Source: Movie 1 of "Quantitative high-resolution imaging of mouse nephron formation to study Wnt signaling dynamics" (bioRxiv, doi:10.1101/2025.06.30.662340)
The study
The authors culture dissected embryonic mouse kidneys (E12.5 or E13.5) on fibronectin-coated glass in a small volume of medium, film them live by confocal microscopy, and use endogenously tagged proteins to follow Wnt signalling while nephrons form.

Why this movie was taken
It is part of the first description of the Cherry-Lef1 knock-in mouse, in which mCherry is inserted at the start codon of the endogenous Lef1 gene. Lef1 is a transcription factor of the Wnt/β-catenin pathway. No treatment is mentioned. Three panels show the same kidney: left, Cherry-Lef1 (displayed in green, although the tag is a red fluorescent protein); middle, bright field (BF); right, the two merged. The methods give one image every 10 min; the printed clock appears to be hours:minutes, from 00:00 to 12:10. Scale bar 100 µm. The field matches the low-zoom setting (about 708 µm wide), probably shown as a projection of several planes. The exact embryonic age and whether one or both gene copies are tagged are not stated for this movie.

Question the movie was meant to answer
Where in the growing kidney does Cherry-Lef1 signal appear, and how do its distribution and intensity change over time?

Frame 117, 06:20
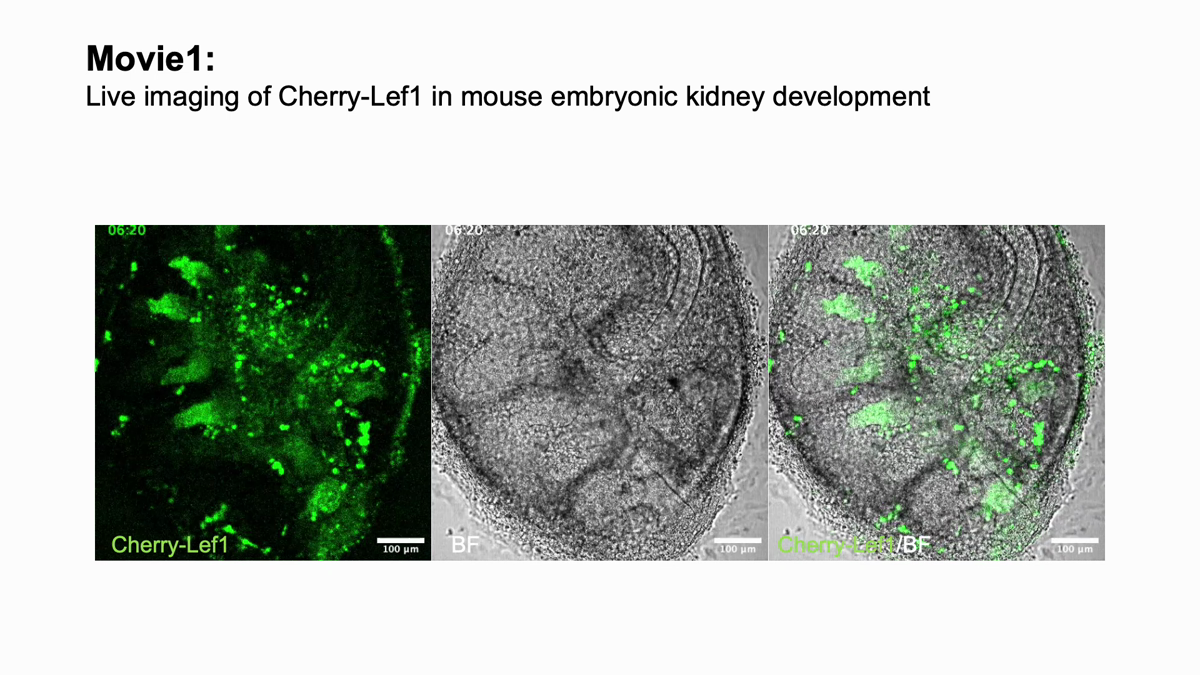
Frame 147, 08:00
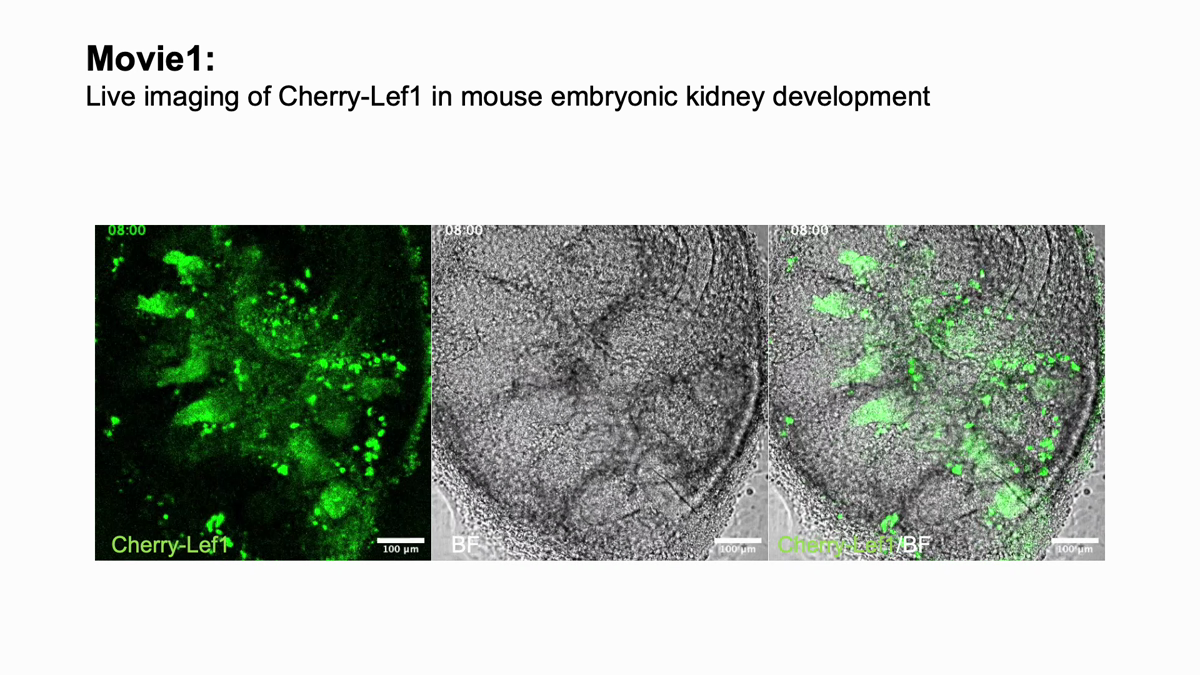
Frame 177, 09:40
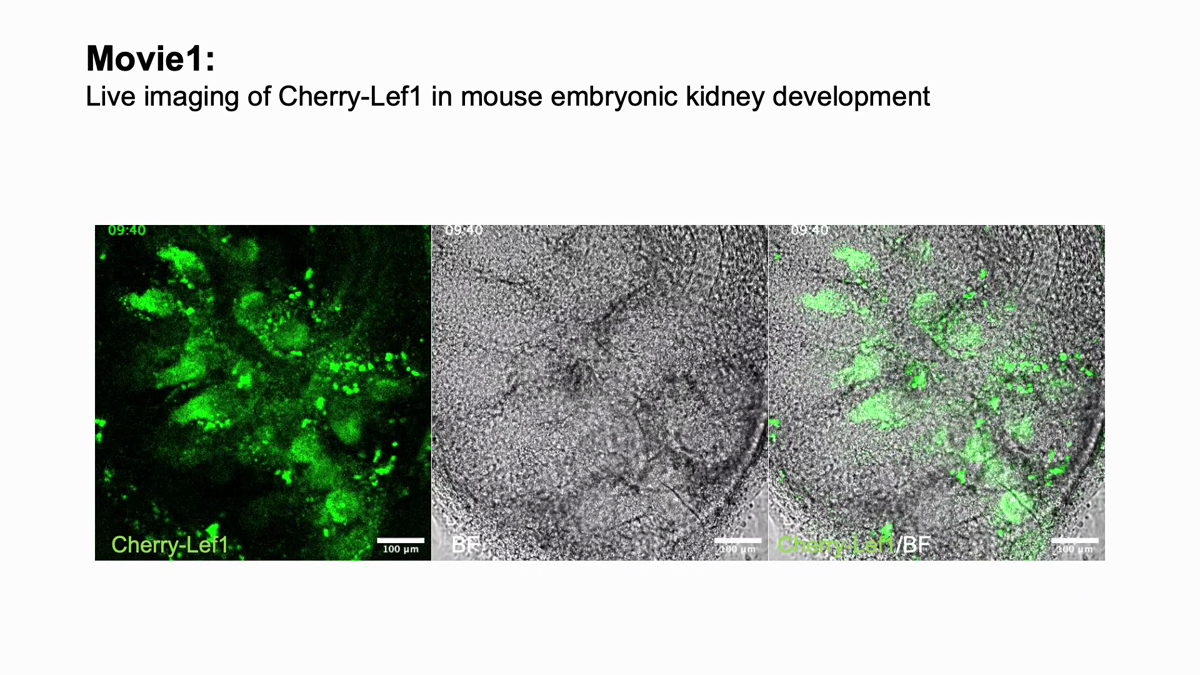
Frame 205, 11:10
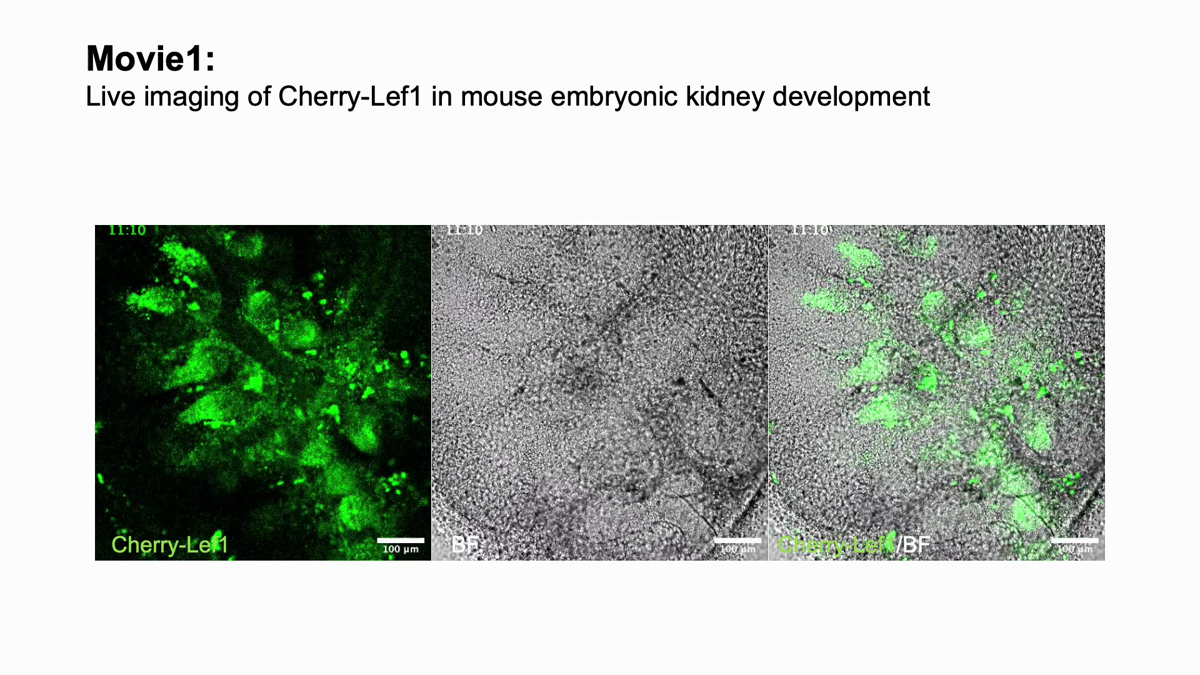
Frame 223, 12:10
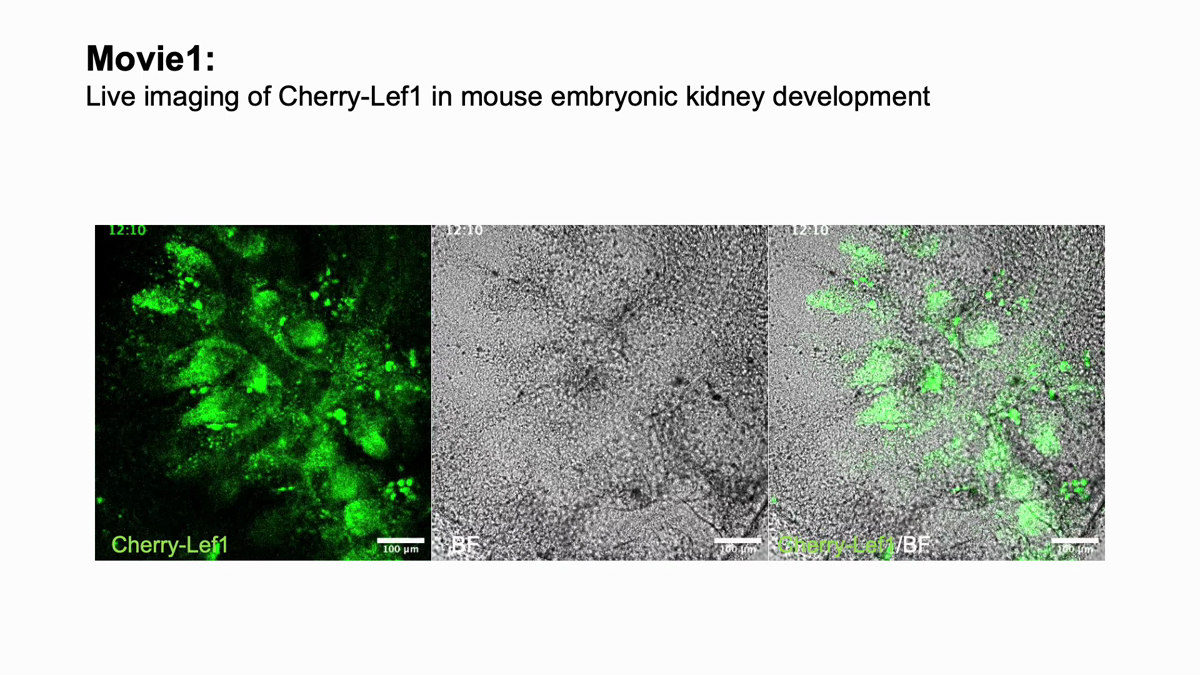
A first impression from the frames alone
A thin, straight Lef1-positive line follows mainly one side of the bud branch and starts earlier than the notes say. A narrow oblique line is already traceable beside the central pair at about 08:20–09:40. It stays there to the end, while the opposite edge of the branch shows no equally continuous line. Its straight, persistent course is unlike the rounded nephron domains. From established knowledge, Wnt from collecting-duct epithelium also signals to the adjacent interstitium, so the line could be periductal stroma switching on Lef1 (inference). It could instead be flattened mobile cells held against the duct, or the compressed edge of the central domains. A stromal response would be a second Wnt readout in the same reporter and would need separating from nephron measurements.

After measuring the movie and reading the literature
Lef1-positive band beside one kidney duct branch
In one cultured kidney, a band of tissue carrying the Wnt-pathway protein Lef1 lies just outside a branch of the duct, and by about 10 hours a similar band lies on the other side; what cells these are is untested, but supporting tissue already known to respond to Wnt from the duct is most likely.

What cells form this line, and whether Wnt causes it, is untested: no marker, single-plane nuclear image, untagged kidney or Wnt block is available. The evidence is one branch in one kidney. Movie 4, the only independent field, shows no clear equivalent.

Within that limit the observation is partly right. Movies 1, 2 and 3 show the same kidney, so Ctnnb1-Venus marks the duct. In the overlay, a Cherry-Lef1 ridge lies outside the duct on the side of the two central vesicles, 24-32 µm from its midline, with a dimmer gap to the lower vesicle. It is not duct epithelium and not simply that vesicle's wall.

The early timing is weaker than stated. At 06:10 there is already the edge of a broad Lef1-positive field, about 94 grey levels against 47 over the duct. A ridge brighter than the tissue behind it clears zero in 5 of 11 tested frames: once near 08:20, then not at the next two, then in 4 of 5 frames from about 09:50. Signal over the duct falls meanwhile from about 49 to 34, which fits Lef1-positive tissue above the duct thinning as the explant spreads (inference). New Lef1 activation cannot be separated from this.

The asymmetry is a matter of degree. The pair side is more continuous at 17 of 19 listed times, and the automatic profile misses the opposite rim in all 11 frames. Yet hand-placed profiles find an opposite rim in 3 of 3 late frames, from about 10:20, and at the end it is nearly as bright (130 against 136). Those profiles were drawn on rims already seen, and part of that rim curves round a nephron. One control duct also gave peaks of similar prominence, dimmer and farther out, so prominence alone is not specific to this branch.

Periductal stroma is the best explanation (about 55%). Nephron-domain edge, trapped or endothelial cells, and a projection effect remain possible. The line has almost no saturated pixels, and some bead tracks persist, though the pattern along the line does change.

The paper says Cherry-Lef1 is found only in nascent nephrons and derivatives, while its stained kidneys show positive nuclei between nephrons and ducts. Periductal Lef1 is known: a review reports Wnt7b-dependent Lef1 in medullary periductal cells, and stromal beta-catenin is described from E11.5. What is left is live timing beside one early branch, and a caution that nephron measurements near ducts may include non-nephron Lef1 signal.

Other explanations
1. Edge of nephron domains or pretubular mesenchyme, about 25%. For: the opposite rim wraps a nephron; the line lies between duct and vesicles. Against: dim gap to the lower vesicle; the line runs past it.
2. Bright mobile or endothelial cells held against the duct, about 10%. For: bright beads sit in the line; the pattern along it changes, correlation 0.70 at one time point and 0.38 at ten, lower than on the opposite side (0.80 and 0.46). Against: the line shows in medians, with at most 0.1% saturated pixels from frame 129; by eye several bead tracks persist and drift slowly. A stationary endothelial strand is not excluded.
3. Projection or contrast artefact, about 9%. For: maximum projection of 8 µm planes; the control duct gives similarly prominent peaks. Against: the line is brighter than the tissue behind as well as the duct, so it is not merely the edge of a dark gap, and it stays at the duct margin.
4. Venus bleed-through, about 1%. Cherry is lowest where Venus is high. The lumen line in Movie 4 is a different location.

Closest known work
Nearest opened: PMC3928513 (review, passages read). It reports that medullary periductal cells express Axin2 and Lef1 in a Wnt7b-dependent way, with BAT-gal colocalised with Lef1. Same: Lef1 beside the duct. Differs: medulla rather than an E12.5-type explant, fixed rather than live.
PMC4372213 (passages read): stromal beta-catenin at E11.5-E17.5, nuclear in some cells; cites stromal response to Wnt7b. Same: stromal Wnt-pathway competence. Differs: no Lef1 in the passages read.
PMC2685965 (Yu et al. 2009, primary source): attempted, unavailable, known only through citing papers.
What is left as new: only the live timing beside one early branch.

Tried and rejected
Complete, lasting one-sidedness: not upheld (opposite rim in 3 of 3 hand-placed late profiles), though the pair side is more continuous at 17 of 19 times. A fixed delay between sides: withdrawn, opposite onset not measured. Secure onset at 08:20: not upheld (interval clears zero at 154, not at 162 or 172). Venus bleed-through: rejected. Independent repeat: none. Hand-placed profiles were drawn on rims already seen, so are open to selection; the pair-side one at frame 162 is nearly a step (121 behind, 135 peak). Edge alignment on the opposite side was erratic. Mistraced midline near frame 175 ignored. Lower-left limb control invalid because its trace ran through a nephron.

